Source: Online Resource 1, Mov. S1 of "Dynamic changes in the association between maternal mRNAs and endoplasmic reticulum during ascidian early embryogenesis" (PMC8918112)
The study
The authors image the ER of eggs and early embryos of the ascidian Ciona intestinalis type A (Ciona robusta), alone or together with mitochondria, microtubules or maternal mRNAs, to describe how they are arranged during the first cell cycle and early cleavages.

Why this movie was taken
It is the live view of the ER that opens the study. Dechorionated unfertilised eggs were injected with the carbocyanine dye DiIC18(3) in soybean oil (red, labels ER membranes), fertilised, and filmed by time-lapse confocal microscopy during the second phase of ooplasmic movement, before first cleavage. One whole egg is in the centre; parts of others are at the edges. The matching figure shows mid-plane optical sections from 45 to 55 min after fertilisation at 18 °C, with animal pole up, anterior left and posterior right; the movie probably shares this orientation and period, but this is not stated. No clock or scale bar is seen in the frames supplied; the frame interval is not given.

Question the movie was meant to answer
How is the ER distributed in the living egg during this period, and does its distribution change?

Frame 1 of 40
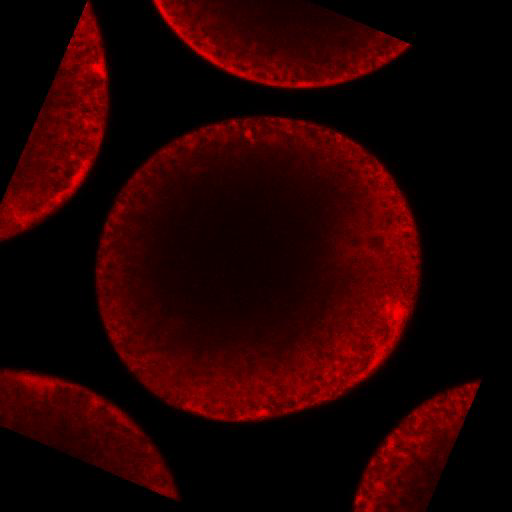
The fertilised *Ciona* egg is sorting its contents along the future body axis before it first divides. Its ER is a continuous membrane network that stores calcium, makes proteins and lipids and, in the cortex of ascidian eggs, carries maternal mRNAs that help specify posterior fate, although in *Ciona* some of these leave the dense ER before the second phase [PMC8884010]. From other work, an actin contraction soon after fertilisation gathers cortical ER and the mitochondria-rich myoplasm toward the vegetal pole. The second phase shifts them posteriorly and needs microtubules: both the sperm aster and a separate array beneath the posterior-vegetal cortex have been implicated [PMC11520962]. DiI spreads through membranes continuous with the injected oil drop, so this movie asks where the ER lies during that shift and whether it redistributes.

If the movie shares the figure's orientation, the ER is already polarised: a dense cortical crescent lines the posterior-vegetal side, ending in a brighter patch toward the equator, while thinner, granular ER occupies the rest of the periphery. Two small dye-free bodies lie side by side in the animal-posterior cytoplasm, the deeper one flanked by slightly denser ER; pronuclei or vacuoles are both possible. The crescent suggests that posterior relocation has begun, though one frame cannot show movement. The dim centre may hold less ER, but poor light penetration through yolk or incomplete dye spread could also darken it. No cleavage furrow is visible, so the egg is still one cell.

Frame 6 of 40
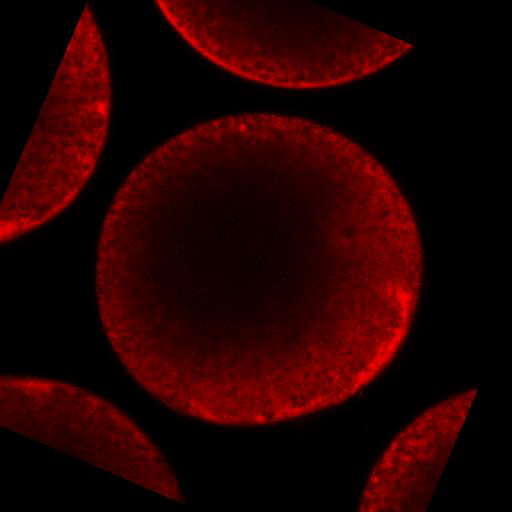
The egg is gathering cortical ER toward its future posterior side, fitting the second phase of ooplasmic movement. The patch at the crescent's equatorial end creeps about 6° along the cortex toward the equator, and the crescent behind it becomes brighter, thicker and more continuous. A bright ER focus on the vegetal cortex moves about 8° the same way, whereas the animal cortex shifts only 2–3° and the anterior cortex hardly at all. Whole-egg rotation is therefore an unlikely cause: the posterior and vegetal cortical ER is sliding relative to the rest of the cell, although a focus drift could contribute to the brightening.

In ascidians this phase depends on microtubules, so microtubule forces probably act here; this dye does not show them. Whether maternal mRNAs travel with this ER cannot be seen. Of the two dye-free bodies in the animal-posterior cytoplasm, the outer one fades from the section while the deeper one, beside its denser ER, becomes clearer.

In a neighbouring egg, an ER focus also travels steadily along the cortex while a dense region shifts the same way, suggesting similar movement, though rotation is harder to exclude there. The central egg remains undivided.

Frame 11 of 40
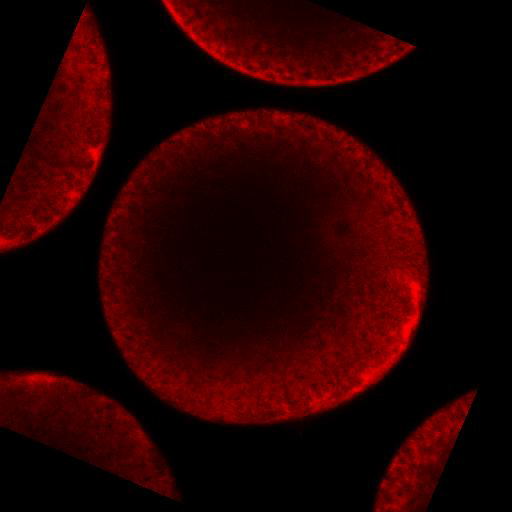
The egg is still drawing its vegetal cortical ER posteriorly and feeding it into the crescent. The crescent's leading patch advances about 5° toward the equator and closer to the surface, while a small ER focus and its dye-free gap on the vegetal cortex move about 9° the same way and the vegetal cortex behind becomes more diffuse. The animal and anterior cortex hardly shift, so this is not the whole egg turning.

ER arriving from behind faster than the front leaves should pile up in the posterior domain; the dense band becomes continuous but is not yet shorter. Cortical pulling combined with resistance or slowing near the equator could produce this convergence.

The remaining dye-free body in the animal-posterior cytoplasm drifts inward by about 7% of the egg radius, and it sits within a halo of denser ER that moves with it. That makes a pronucleus with the sperm aster more likely than a vacuole, since ER gathers around asters in other cells, but neither nucleus nor microtubules are labelled. The neighbour's ER focus also keeps travelling along its cortex. The central egg remains undivided.

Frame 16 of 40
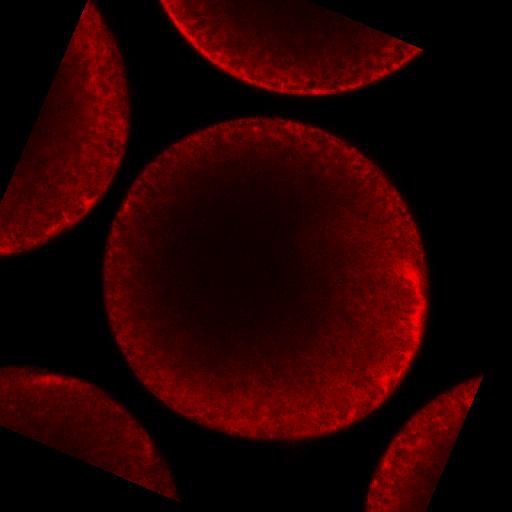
The egg moves its ER faster now and has carried the leading end of the crescent to just past the posterior equator. The tip advances about 9° and the trailing end about 14°, so the dense band begins to shorten. The animal and anterior cortex shift slightly the other way, so rotation of the whole egg cannot explain this. A bright focus within the trailing part also moves posteriorly. ER is now densest near the equator, while the crescent's vegetal part looks thinner and broken by dye-free gaps, possibly yolk or vesicles. This fits cortical ER being pulled into a smaller posterior domain, although a change of focal level could alter the brightness.

The flattened vegetal-posterior outline rounds up over the same interval, perhaps as cortical tension changes or because the section lies at another level.

The dye-free body also speeds up, moving inward another 10% of the radius by frame 14 as it fades, and its halo of ER remains as a faint patch after the body is lost. This inward run with surrounding ER supports a pronucleus leaving the posterior cortex with the sperm aster, though only a nuclear or microtubule label could confirm it. The neighbour's focus also keeps travelling along its cortex. The central egg remains undivided.

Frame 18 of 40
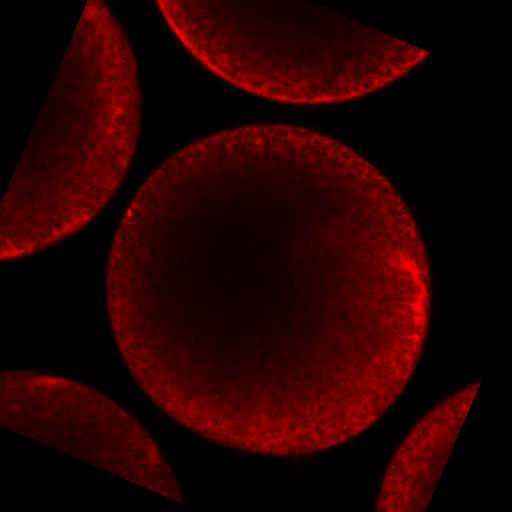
The egg is compacting its cortical ER into a posterior domain that now straddles the equator. Allowing for a small shift shared by the eggs, the leading patch has moved farther past the equator toward the animal side, at its fastest pace so far (about 4° per frame), and its tip bends inward, away from the surface. Behind it, the trailing focus first moves posteriorly, then loosens into diffuse ER, leaving a shorter dense crescent with a more even vegetal cortex.

In the deeper cytoplasm, a faint ER-rich patch lies where the dye-free body and its halo were heading, ahead of the crescent on the animal-posterior side. It probably marks the sperm aster and pronuclei, around which ER would gather.

The crescent's inner face now carries clearer short strands pointing toward the cell interior, hinted at earlier. ER commonly aligns along microtubules, so these strands and the inward-bent tip could mark ER following the aster. In fixed *Ciona* eggs dense ER does extend inward after the sperm aster, while a separate cortical microtubule array underlies the myoplasm [PMC8884010, PMC11520962]. Microtubules are unlabelled here, and fine streaks could be exaggerated by image compression.

The egg also lengthens slightly along the animal–vegetal axis, through cortical relaxation or a changed section. The neighbour's travelling focus fades too, so some loss of detail may reflect focus. No furrow has formed.

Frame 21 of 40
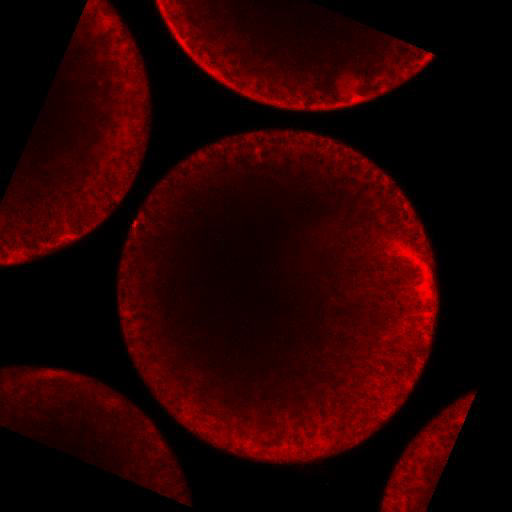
The egg continues to draw its densest ER past the posterior equator, so most of the compact crescent now lies on the animal side, if the assumed orientation is right. Allowing for egg drift, tip and trailing end advance by a similar 10°, so the band itself shortens little, although the ER on the vegetal side still flows in faster. Foci on the animal and anterior cortex shift by 2–4°, suggesting a slight turn of the whole egg, but the crescent moves much farther, so rotation explains only part of this.

The tip also extends deeper, leaving granular ER between it and the surface. The faint ER-rich patch in the deep cytoplasm meanwhile moves toward the animal–vegetal axis, keeping roughly the same lead ahead of the tip. ER being drawn from the cortex behind the aster would fit both, although the patch is only a probable marker of the aster and a changing section through a curved sheet could also look like a deepening tip. One inward strand behind the crescent persists and travels with it, making a compression artifact less likely and suggesting that the strand is part of the moving network.

A diffuse ER mass gradually appears beneath one neighbour's cortex, by gathering there or entering focus. The central egg remains undivided.

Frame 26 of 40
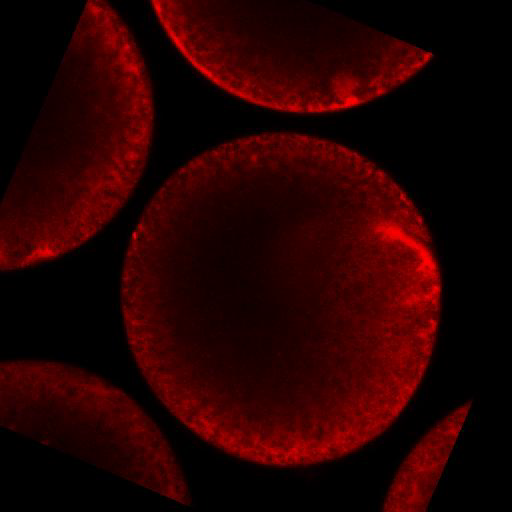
The egg keeps carrying its dense posterior ER toward the animal side while drawing the crescent's inner part out. Its tip and trailing end both advance by more than the slight turn of the whole egg, shown by the animal and anterior foci, can explain. The band's extent around the egg hardly changes, but its inner arm brightens, thickens, straightens and lengthens by roughly a fifth, so the crescent becomes an oblique sheet running from the cortex inward. Its tip stays about as deep as before.

The deep ER-rich patch ahead of it moves nearly to the animal–vegetal axis, on the animal side of the centre, and elongates. Sheet and patch sweep the same way together, as expected if the aster draws the sheet behind it, but moving together does not show which pulls.

More ER follows behind. The vegetal cortical ER moves about twice as far as the crescent; a small cortical focus travels up from the vegetal side, and clearer inward strands gather near the equator, separated from the crescent by sparser ER. The posterior domain is therefore probably gaining material from the vegetal cortex, though a shift in focus could sharpen these strands.

The mass beneath one neighbour's cortex persists, so it is not a momentary focus effect, and another neighbour's cortical ER focus keeps travelling. The central egg remains undivided.

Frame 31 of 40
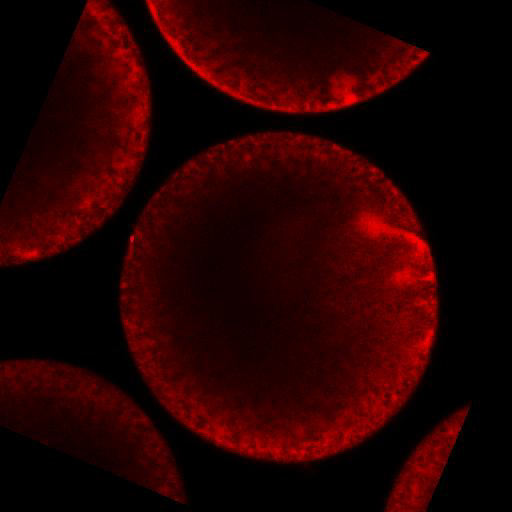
The egg is now drawing the tip of its posterior ER inward as well as toward the animal side, but more slowly. After allowing for drift and another slight whole-egg turn, the crescent's tip moves gradually deeper and swells into a knob, while its cortical end continues along the surface. The band between them stretches a little further and narrows into a stalk joining inner ER to the cortex. Inward pulling while the cortical end stays attached could explain this, although neither microtubules nor anchors are labelled.

The deep ER-rich patch slows too and settles close to the animal–vegetal axis. Its slowing together with the tip supports a mechanical link between them, or a shared flow of cytoplasm. Other work places the sperm aster at the egg centre by 50 min, as the cortical microtubule array shrinks into the posterior pole [PMC11520962], so these could be the same events if the movie covers that time.

The strands near the equator condense into a second inner mass, still linked to the cortex, which moves closer to the crescent. A smaller cortical focus follows and ER brightens behind it, strengthening the idea of successive supply from the vegetal cortex. A neighbour's subcortical mass also brightens and becomes more distinct, so such condensation may not be unique to this egg, though refocusing could contribute. The central egg remains undivided.

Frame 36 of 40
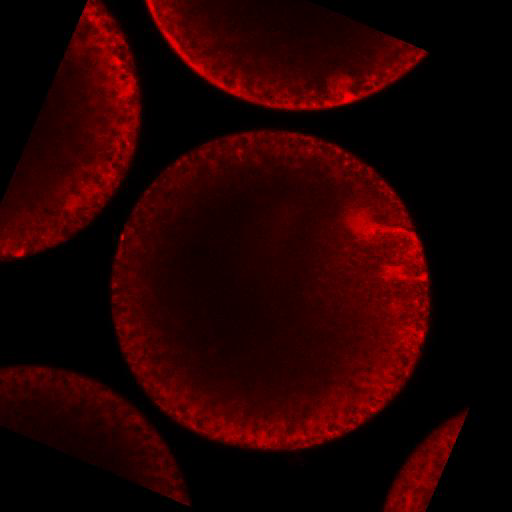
The egg has largely stopped carrying its dense posterior ER along the cortex and is reshaping it in place. Once the drift of the whole egg is subtracted, the inner knob and the second inner mass hardly move around the egg, although the knob broadens and sinks slightly deeper. The deep ER-rich patch near the animal–vegetal axis has stopped as well. This shared halt fits transport ending once the aster, if the patch marks it, has reached the interior. The stalk joining the knob to the cortex thins and fades at its cortical end, and the knob dims too, so membrane is not simply draining inward along the stalk; spreading within the network or a small focus change could dim both. The second mass also keeps a thin cortical link. Cortical attachments or a force balance may hold this ER posteriorly.

Vegetal to these masses, the cortical ER still creeps posteriorly by about 5–7°, the trailing focus spreads into broader granular ER, and a faint third inner spot appears beneath the cortex; supply is probably continuing weakly. The egg also becomes rounder, so relaxing cortical tension or a changed section could contribute. The neighbour's mass shrinks and dims slightly, which weakens the suggestion that it was condensing. No furrow has formed.

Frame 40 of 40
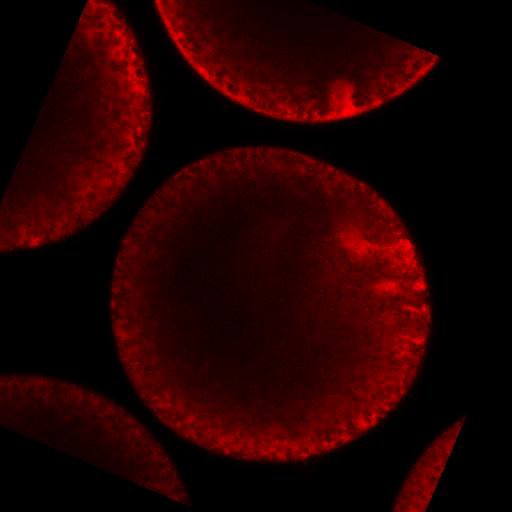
The egg keeps its posterior ER nearly in place and ties it to the cortex more broadly. After allowing for drift, the knob and second mass keep almost the same depth, while the adjacent animal-posterior surface flattens toward them, interrupting the earlier rounding. Inward pulling through cortical links could explain the flattening, though a changed section could too. The deep ER-rich patch also stays near the animal–vegetal axis, still elongated.

The knob spreads and dims slightly while the stalk shortens and its cortical end thickens into bright granular ER, so the stretching seen earlier has partly reversed. The second mass's link becomes less distinct, leaving a bright cortical spot, and short inward strands sharpen vegetal to it. Microtubules probably guide these strands, but remain unlabelled.

A neighbour's mass brightens into a column rooted in its cortex, reversing its earlier slight dimming and reviving the idea that it was condensing, unless focus changed.

Over the movie, a cortical ER crescent became a compact posterior domain with inward extensions, while a second, fainter ER domain moved from the animal-posterior cytoplasm to near the egg's axis; no furrow has formed.

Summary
The fertilised *Ciona* egg relocates cortical ER, a calcium-storing membrane network, to its posterior side before dividing. Frame numbers are the only times available; the matching figure's 45–55 min period may apply. Anatomical directions assume the figure's orientation.

In frame 1, dense ER lines the posterior-vegetal cortex as a long crescent. It slides slowly toward the equator until about frame 11, fastest between frames 16 and 21, and slows to a halt by about frame 31. ER on the vegetal side moves farther than the tip, so material converges, and between frames 11 and 18 the dense band shortens from about 57° to 44° of the circumference. In frames 18–31 its inner arm is drawn into an oblique sheet and then a knob on a cortical stalk, and a second inner mass forms nearby. In frames 31–40 the knob dims slightly and, after fading, ER at the stalk's cortical end thickens again.

A fainter ER domain, first a halo around a dye-free body, moves from the animal-posterior cytoplasm almost to the animal–vegetal axis by about frame 29, ahead of the crescent, then stays there. It probably surrounds the sperm aster and pronuclei. From other work this phase needs microtubules, and both the sperm aster and a posterior-vegetal cortical array have been implicated [PMC8884010, PMC11520962]; neither is labelled here. The egg remains undivided.

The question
The movie answers the question partly: clearly for change in the imaged section, less so for the whole egg. ER is unevenly distributed throughout, with granular ER around the periphery, a dense posterior domain and a faint deep one. The posterior domain changes from a long posterior-vegetal crescent (frame 1) to a brighter, more continuous one reaching the equator (frame 11), then a compact band mostly on its animal side (frame 21), and finally masses extending inward with cortical links (frames 31 and 40). Its movement exceeds the egg's drift and slight turning. The dark centre cannot be read as lacking ER, because light penetration and dye spread may be limited. One optical section cannot measure total ER. Mechanism and mRNA movement are not shown, and in *Ciona* some maternal mRNAs leave the dense ER before this phase [PMC8884010].

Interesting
1. The deep ER domain leads the crescent's tip by about 25–40° around the egg throughout, and both stop at about frame 30. The aster may draw the posterior ER inward behind it, or both may ride one cytoplasmic flow. I am fairly sure of the paired movement, unsure that the domain marks the aster. Imaging ER with labelled microtubules and DNA, then cutting between domain and crescent by laser, would test this.

2. The posterior ER splits into spaced inner masses with cortical links (frames 31–40). Separate microtubule bundles might draw in discrete portions of the network. I am fairly sure of the pattern in this section, but unsure of the cause; one folded sheet could look similar. A neighbouring egg's cortex-rooted mass hints that this is not unique. Volumetric imaging with labelled microtubules, plus nocodazole added only after the crescent reaches the equator, would test this.

3. Vegetal ER advances more than the crescent's tip (frames 6–31), yet the dense band shortens mainly in frames 11–18. Shrinkage of the cortical microtubule array, or resistance near the equator, could compact the ER. I am fairly sure of the convergence, unsure of the cause. Tracking photoactivated ER patches with labelled cortical microtubules and actin would separate these.

